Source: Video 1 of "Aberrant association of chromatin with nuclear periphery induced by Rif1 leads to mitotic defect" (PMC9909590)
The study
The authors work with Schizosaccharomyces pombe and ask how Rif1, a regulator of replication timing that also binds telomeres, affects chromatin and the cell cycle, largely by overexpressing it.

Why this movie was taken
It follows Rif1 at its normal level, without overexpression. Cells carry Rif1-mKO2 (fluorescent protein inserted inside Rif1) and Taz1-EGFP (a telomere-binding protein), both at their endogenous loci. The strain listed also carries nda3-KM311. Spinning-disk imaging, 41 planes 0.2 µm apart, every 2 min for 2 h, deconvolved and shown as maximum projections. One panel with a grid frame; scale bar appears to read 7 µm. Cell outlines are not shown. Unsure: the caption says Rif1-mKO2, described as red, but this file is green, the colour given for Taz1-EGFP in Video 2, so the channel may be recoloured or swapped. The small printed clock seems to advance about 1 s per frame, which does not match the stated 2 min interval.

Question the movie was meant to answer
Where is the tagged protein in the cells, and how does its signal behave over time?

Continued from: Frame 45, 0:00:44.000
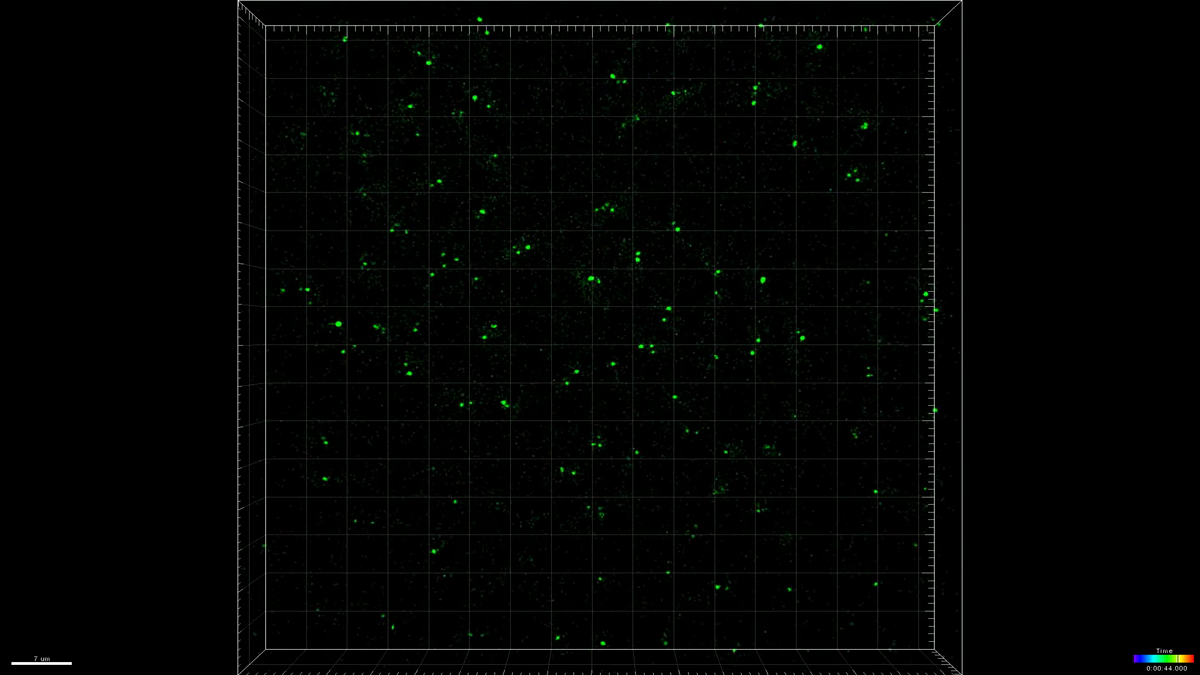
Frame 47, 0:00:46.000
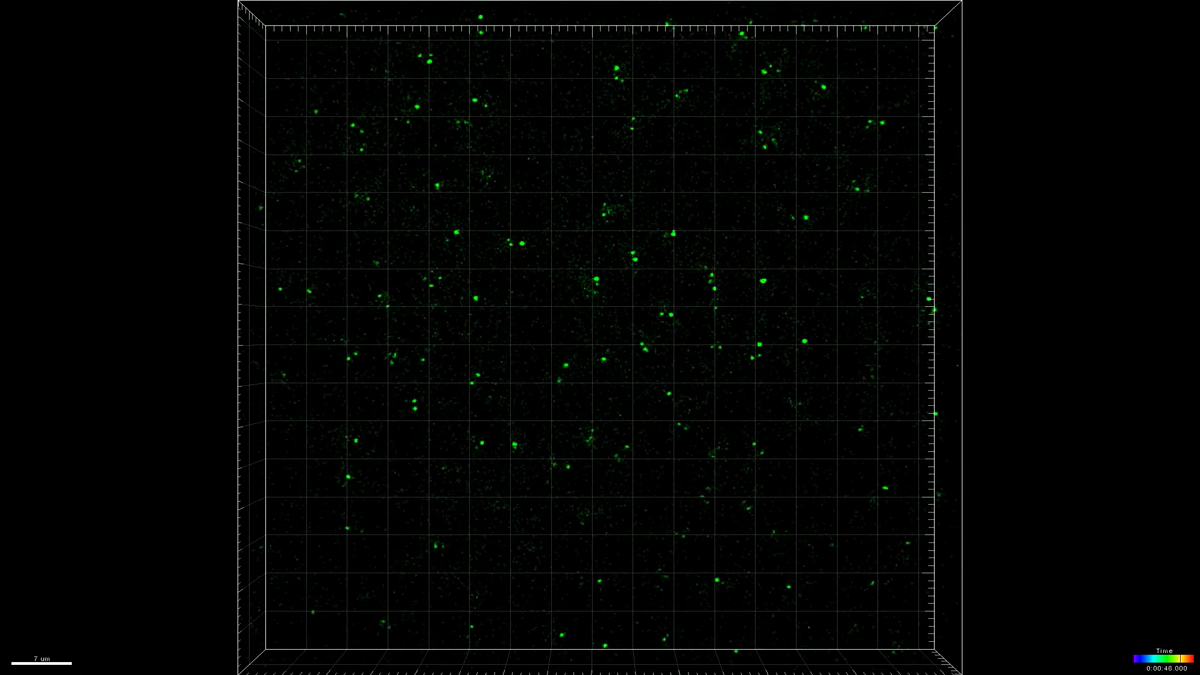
Cells carry their nuclei along in neighbouring groups over this interval (about 4 minutes at the stated spacing), while a few nuclei loosen their telomere clusters. At the upper right, several groups of foci move about 5 µm in one direction, as do several left of centre, yet central nuclei barely shift. Such regional motion rules out uniform stage drift; packed cells pushing or sliding past one another is my guess.

The strongest candidate for mitosis lies in the lower centre: a nucleus with several foci at the start dims to a compact cluster and then to speckle alone, without moving far, as expected when telomeres decluster. No sister sets are visible yet. Just above it, a nucleus holds a tight trio for one step, then fades to weak speckle, and at the lower left a bright focus weakens. Either could be declustering or a change in depth, and one step cannot say which. The scattered upper-central nucleus now has two foci about 1-1.5 µm apart amid speckle, so anaphase there remains unsupported.

The unusually bright focus near the left edge vanished within one frame, so it gives no evidence of telomere reassembly; a passing cell remains possible.

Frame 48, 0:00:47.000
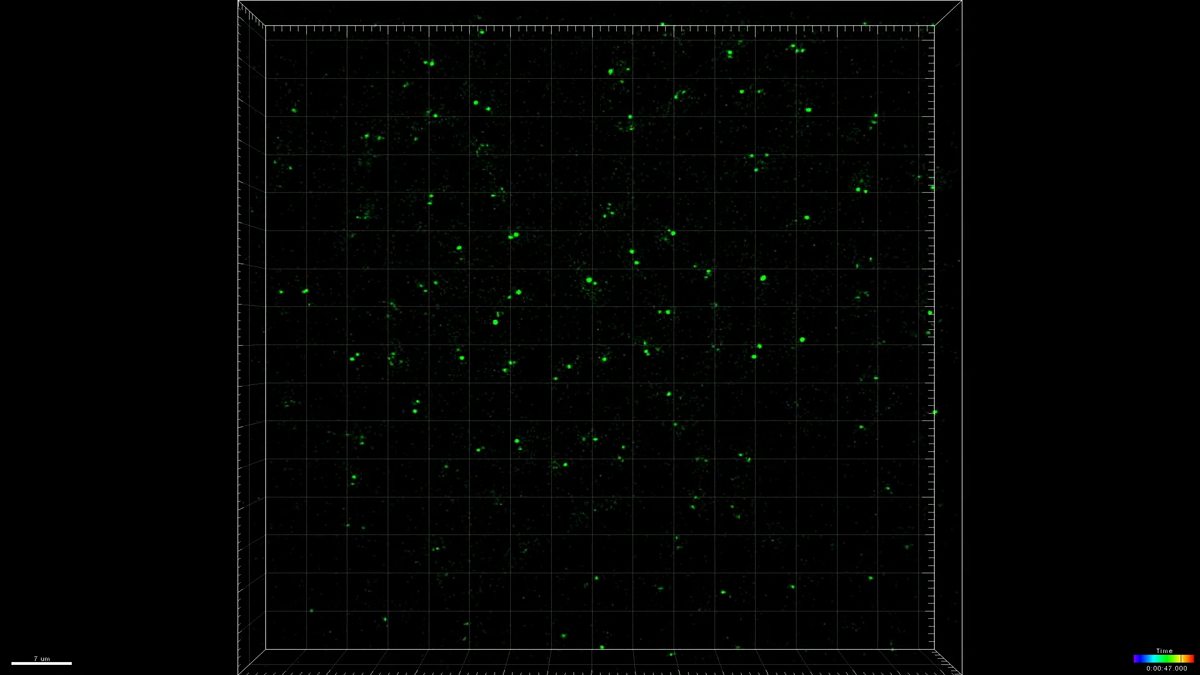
One nucleus probably begins anaphase, while most hold or rebuild compact telomere clusters. In the lower centre, the nucleus that had dimmed to speckle draws that speckle out along a line about 4 µm long, longer than a single nucleus, and the Rif1 haze in the companion channel lengthens the same way. This fits a spindle starting to part chromosomes whose telomeres have already dispersed.

Just above it, the nucleus that had faded to speckle instead shows two clearer foci just over 1 µm apart, within one nuclear diameter, so brief loosening, or foci drifting out of the imaged depth, explains its fading better than mitosis. In the upper centre, the recovering daughter nucleus with two weak foci regains one bright focus amid speckle, consistent with reclustering. The scattered nucleus below it has about three foci but still no separated sister sets.

A central pair widens from about 0.8 to 1.3 µm without dimming, as expected of mobile interphase clusters. Toward the upper right, several groups shift about 3 µm together while nuclei below them stay put, again suggesting cells sliding as neighbours. Left of centre, bright foci rearrange by several micrometres, too far to match reliably, so the extra bright group there cannot be called reassembly.

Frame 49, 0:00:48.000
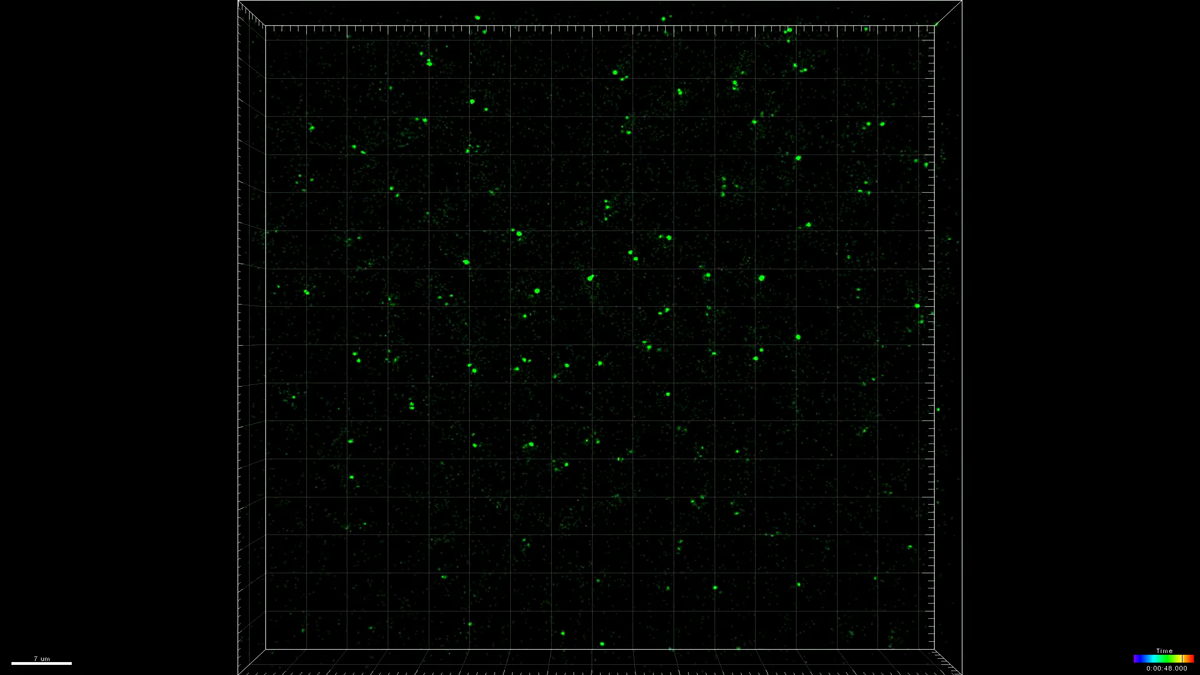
A nucleus continues into anaphase while the surrounding cells shift and most telomere clusters stay compact. In the lower centre, the stretched speckle has parted into two dim patches about 7 µm apart, and the Rif1 haze of the companion channel now lies in two places to match. At the stated interval the chromosomes went from one nuclear span to clear separation within about 4 minutes, the same pace as the earlier divisions. Neither patch has a bright focus, so the telomeres have not yet reclustered.

At the upper right, several groups of foci move about 3-6 µm in much the same direction, whereas nuclei near the centre move less than 1 µm, so neighbouring cells probably slide together.

A few nuclei seem to be rebuilding clusters. Right of centre, a weak patch becomes a clear focus while a faint set about 5 µm away stays weak; if they are sisters, this again fits independent recovery. Upper left of centre, a speckled nucleus also gains a small, clear focus. The scattered upper-central nucleus still has three foci within about 2 µm, now nearly in line, so anaphase there stays unsupported. The central pair that had widened closes to about 1 µm without dimming, showing reversible interphase motion. Speckle rises across the whole field, even between nuclei, so its general increase is probably image noise rather than released protein.

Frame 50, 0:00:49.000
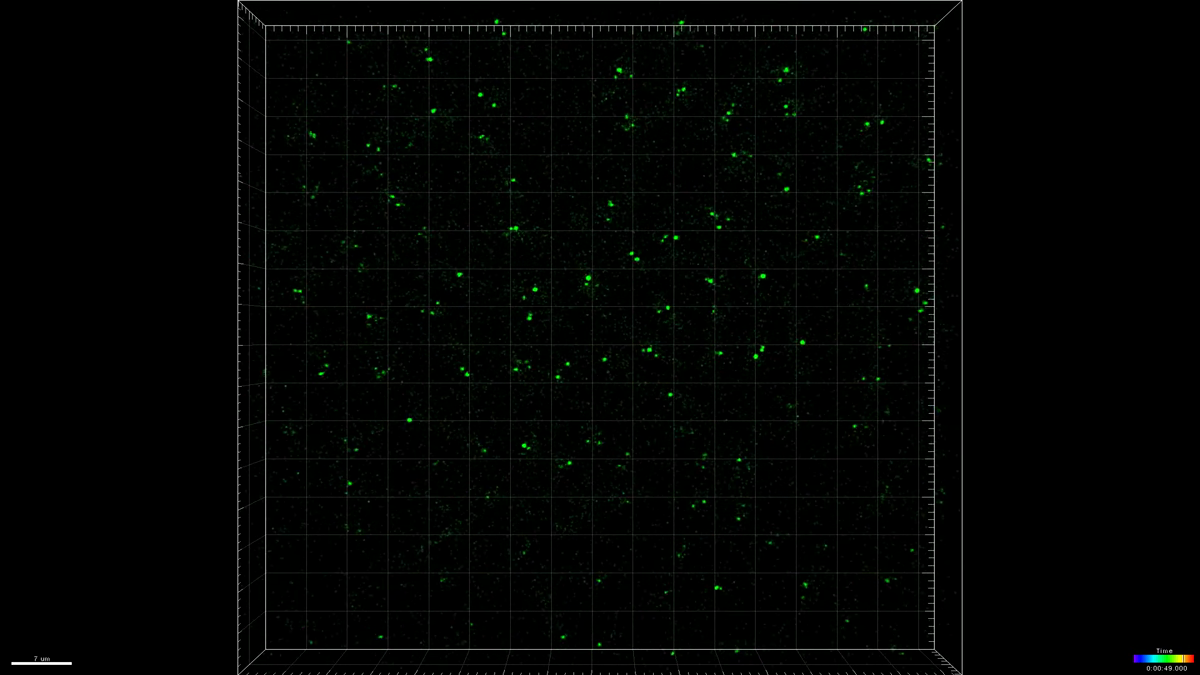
Most nuclei keep their telomere clusters over this step, while the lower-centre division continues: its two dim patches are now about 8.5 µm apart, consistent with a spindle still elongating, and neither has regained a compact focus. No other nucleus clearly starts anaphase. The scattered upper-central nucleus goes from three foci in line to one brighter focus with a weaker one just under 2 µm away, probably as two clusters merged, which again speaks against mitotic entry.

Other clusters partly resolve. Two central nuclei each show a third focus, all within about 1.5 µm and with a bright focus retained, as expected of mobile interphase clusters. Just left of them, a trio weakens into small foci, but one frame cannot establish mitotic declustering. Right of centre, the recovered focus persists while the set about 5 µm away stays faint, so that difference is not momentary flicker.

Cells still shift by region: upper-right groups move about 3.5-5 µm together, upper-left groups move a shorter distance in another direction, and several central nuclei barely move, again arguing against uniform stage drift.

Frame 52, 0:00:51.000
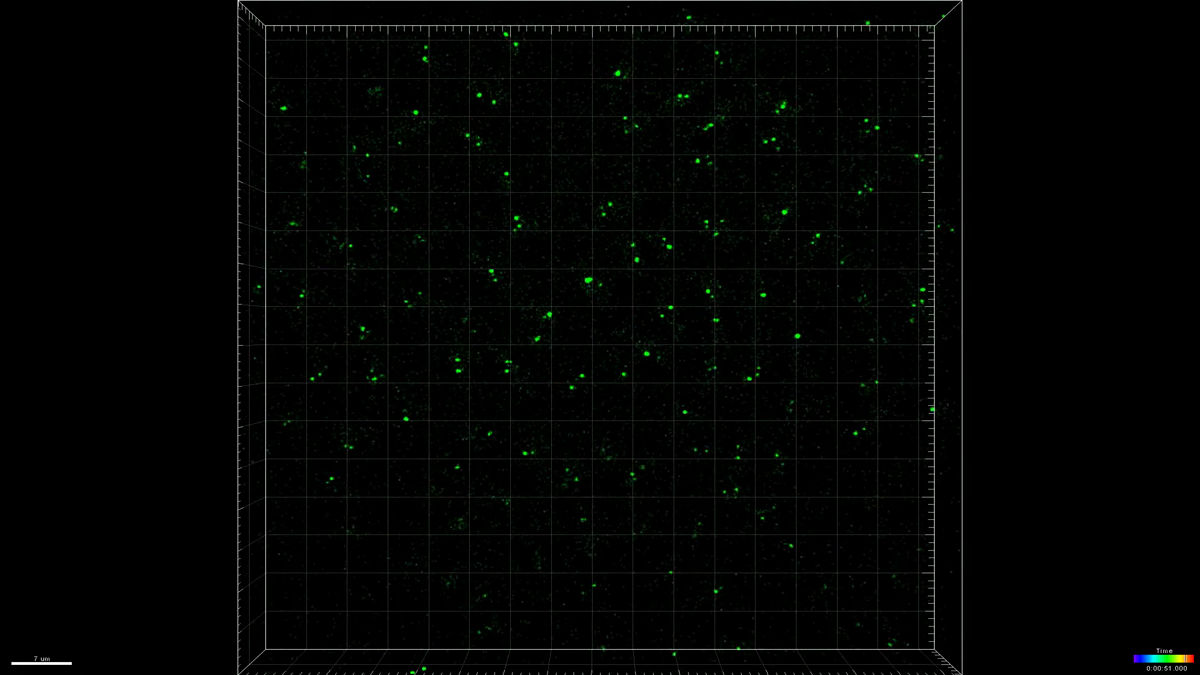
Telomere clusters keep merging and resolving inside nuclei over these two steps (about 4 minutes), with no clear new anaphase. The central pair widens steadily from about 0.9 to 1.8 µm without obvious fading, as expected of mobile interphase clusters. The scattered upper-central nucleus goes from two foci to three and back to two within one nuclear diameter. The weakened trio left of centre gathers into tighter foci, so its brief loosening was probably not mitotic entry.

Right of centre, the formerly faint set gains a clear focus while its counterpart about 5-6 µm away weakens. This undercuts my earlier claim of a stable difference between them: changing clustering or depth could explain the exchange, and independent recovery of sisters is less secure.

Several upper-right groups shift about 3-4 µm while central nuclei barely move, again suggesting cells sliding. A bright central focus lasts one frame only, perhaps carried by a passing cell, so it is no evidence of reassembly.

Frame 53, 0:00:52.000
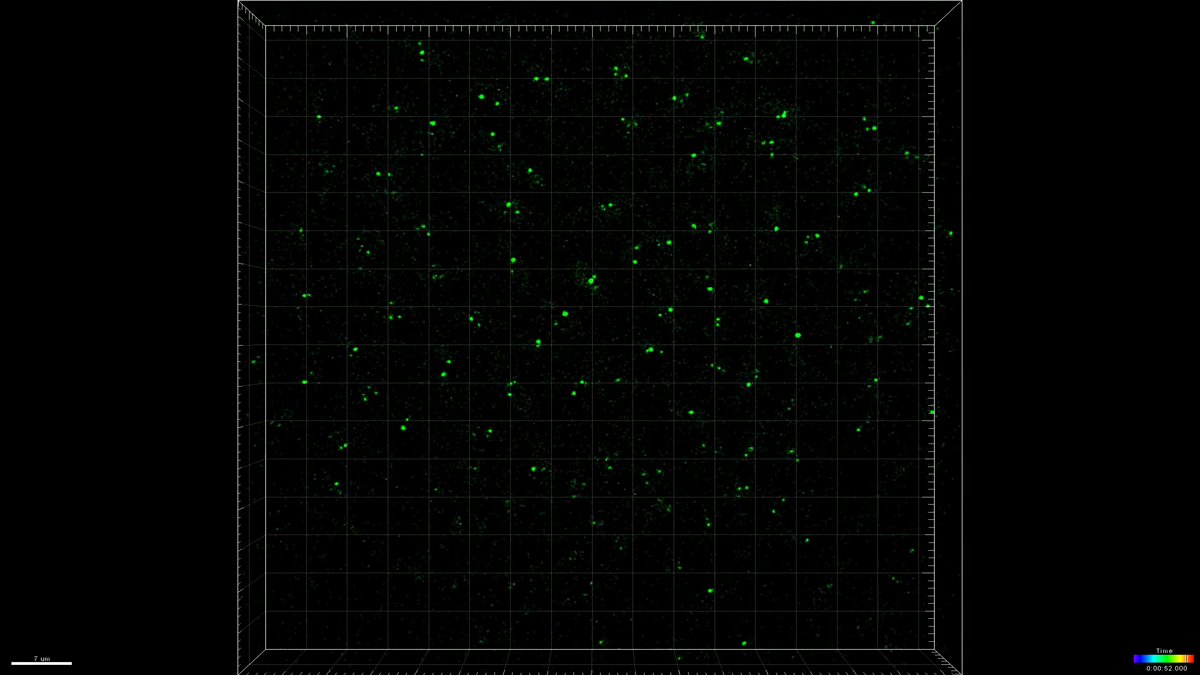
Most nuclei keep compact telomere clusters over this step (about 2 minutes at the stated interval), and none shows a new anaphase. Now cells in the upper left do most of the moving: several single foci and pairs travel roughly 2.5-4 µm, mostly toward the centre, while a pair among them and nuclei right of centre barely shift. That again suggests packed cells sliding past one another rather than uniform stage drift.

Within nuclei, clusters partly resolve. Near the top, what was mainly one bright focus becomes three within about 1.5 µm, and a bright focus below centre gains weaker companions at a similar distance, as expected of mobile interphase telomeres. The brightest central cluster also stretches into a short chain, with speckle beside it. It keeps a strong focus, so this is not yet evidence of mitotic entry; the speckle could be loosely bound protein or a neighbouring nucleus. The central pair that had been widening stops at about 1.5-1.8 µm without dimming, so it shows no anaphase-like separation.

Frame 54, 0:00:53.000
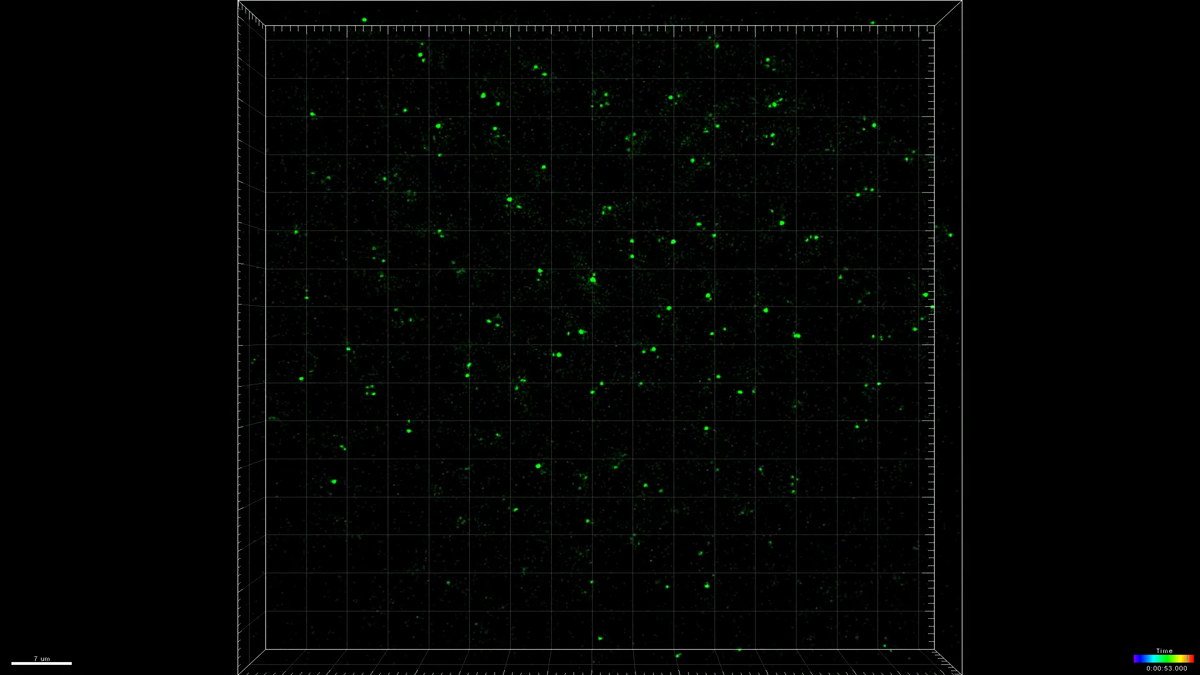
Most nuclei keep compact telomere clusters through this step (about 2 minutes at the stated interval), with no clear new anaphase. One nucleus near the top may be preparing for it: it now holds about five small foci within roughly 2 µm and is probably the one that had just gone from one focus to three, allowing for a shift of about 4 µm. That progressive increase fits telomeres declustering early in mitosis, although sister sets have not parted.

The brightest central cluster, which had stretched into a short chain, tightens to one strong focus with a small companion while speckle persists around it. That makes the stretch look like reversible interphase motion rather than mitotic entry, and the speckle may be loosely bound protein, though this is a guess.

Cells left of and just below the centre now do much of the sliding: several nuclei travel about 2-3 µm in a similar direction, keeping their clusters, while nuclei just right of centre move less than 1 µm.

Clusters also rearrange within nuclei. Right of centre, a tight pair opens from about 0.6 to 1.5 µm, and a weak trio below it gives way to one clearer focus, consistent with reclustering. The scattered upper-central nucleus remains within one nuclear diameter. Toward the upper left, a pair dims to weak foci, but one frame cannot separate declustering from a change in depth.

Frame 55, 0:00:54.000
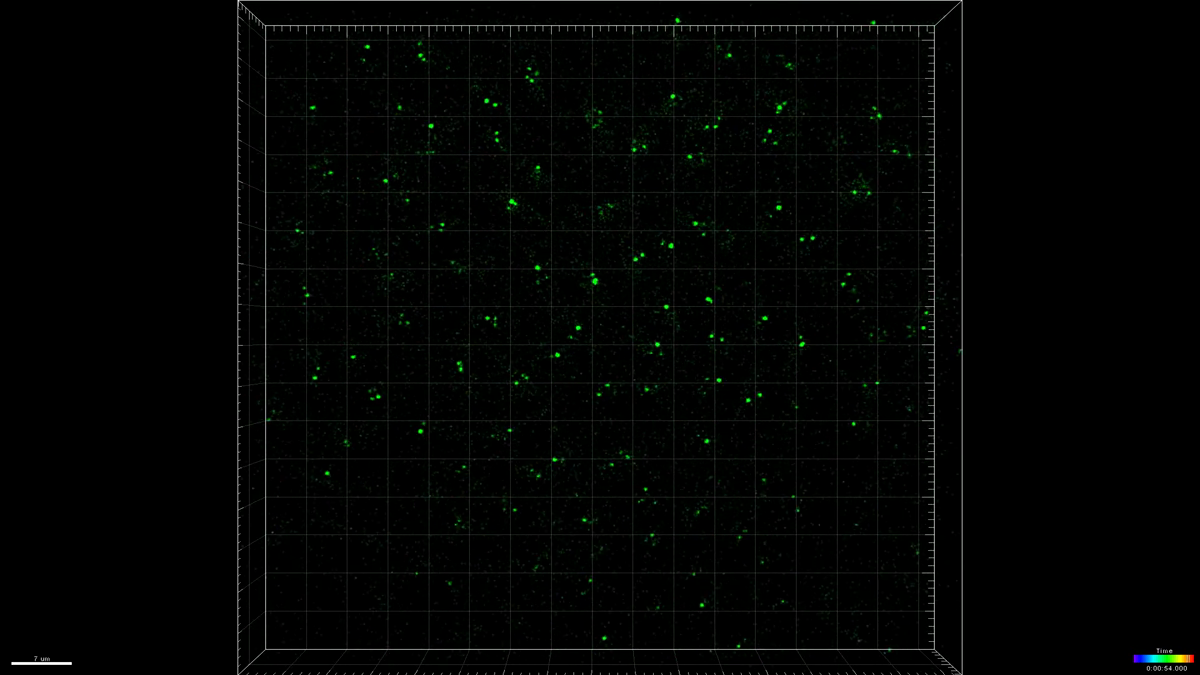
One nucleus near the top continues to decluster its telomeres, while most keep compact foci through this step (about 2 minutes at the stated interval). It now holds about six small foci in a loose ring roughly 2 µm across, weaker than before, as expected if the six interphase-clustered chromosome ends have come apart ahead of anaphase. No sister sets are visible. Where nuclei can be matched most shift only about 1-2 µm, so cell sliding seems calmer.

Just above centre, the long-scattered upper-central nucleus falls from a tight trio to weak speckle while nearby nuclei stay bright. This could be declustering at mitotic entry, but earlier fading that reversed within a frame or two argues for waiting. Between these two, the daughter nucleus of the earlier division near the top gathers two clear foci about 1.2 µm apart, consistent with reclustering.

The central pair that had widened to about 1.8 µm closes to about 0.9 µm while turning and staying bright, again showing reversible interphase motion. The brightest central cluster keeps its strong focus but loses most of the speckle around it, so that speckle was transient; a nucleus at the upper right now shows similar speckle around two retained foci.

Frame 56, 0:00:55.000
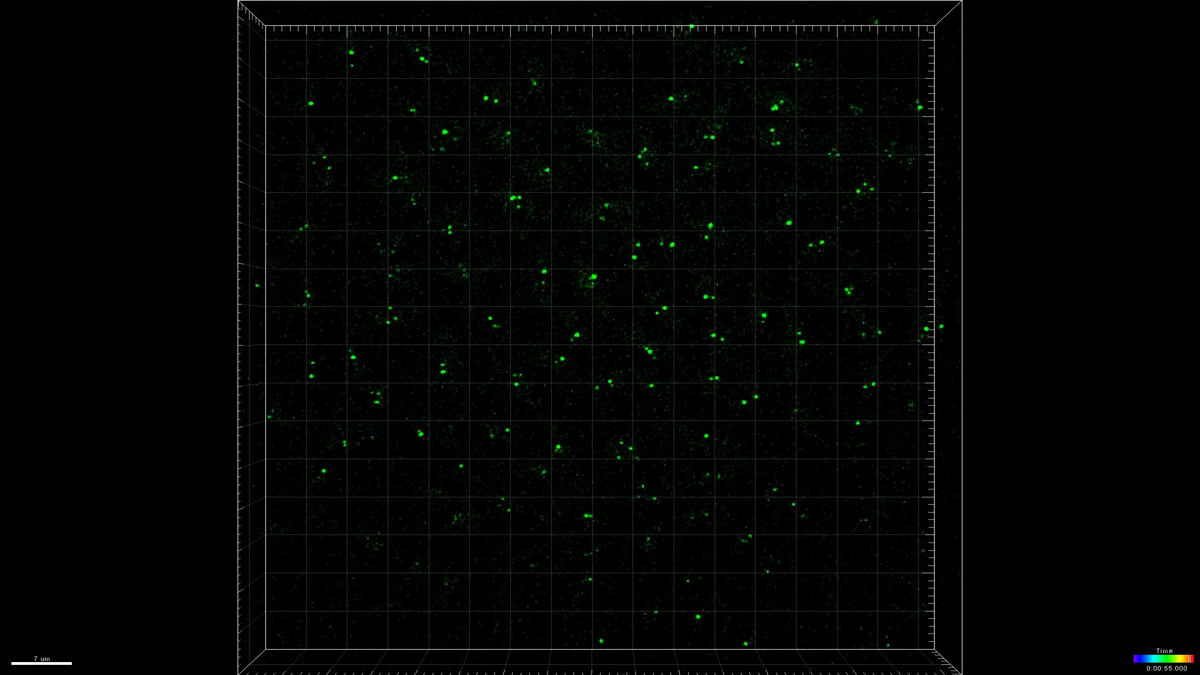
Most nuclei again keep compact telomere foci, and none separates into anaphase-like sets. Near the top, the nucleus with about six small foci in a ring loses that pattern: one weak focus remains amid speckle in the same place, as expected if its telomeres disperse further before anaphase. To its upper left, a bright group of about four foci is reduced to one faint focus, but one step cannot separate declustering from a shift in depth.

The upper-central nucleus that had fallen to speckle now shows two small foci about 1.6 µm apart, still within one nuclear diameter. That fits partial reclustering or a return into better depth and weakens the mitotic-entry reading. The recovering daughter nucleus above it goes from two foci to at least three in a similar span.

The bright central pair reopens from about 0.9 to 1.5 µm while turning nearly a quarter turn, consistent with telomere clusters moving within the nucleus or the nucleus itself rotating. Speckle has returned beside the brightest central cluster, so my earlier "transient" should read fluctuating; its source remains unclear. Matched nuclei shift mostly 2 µm or less, so cell sliding stays modest.

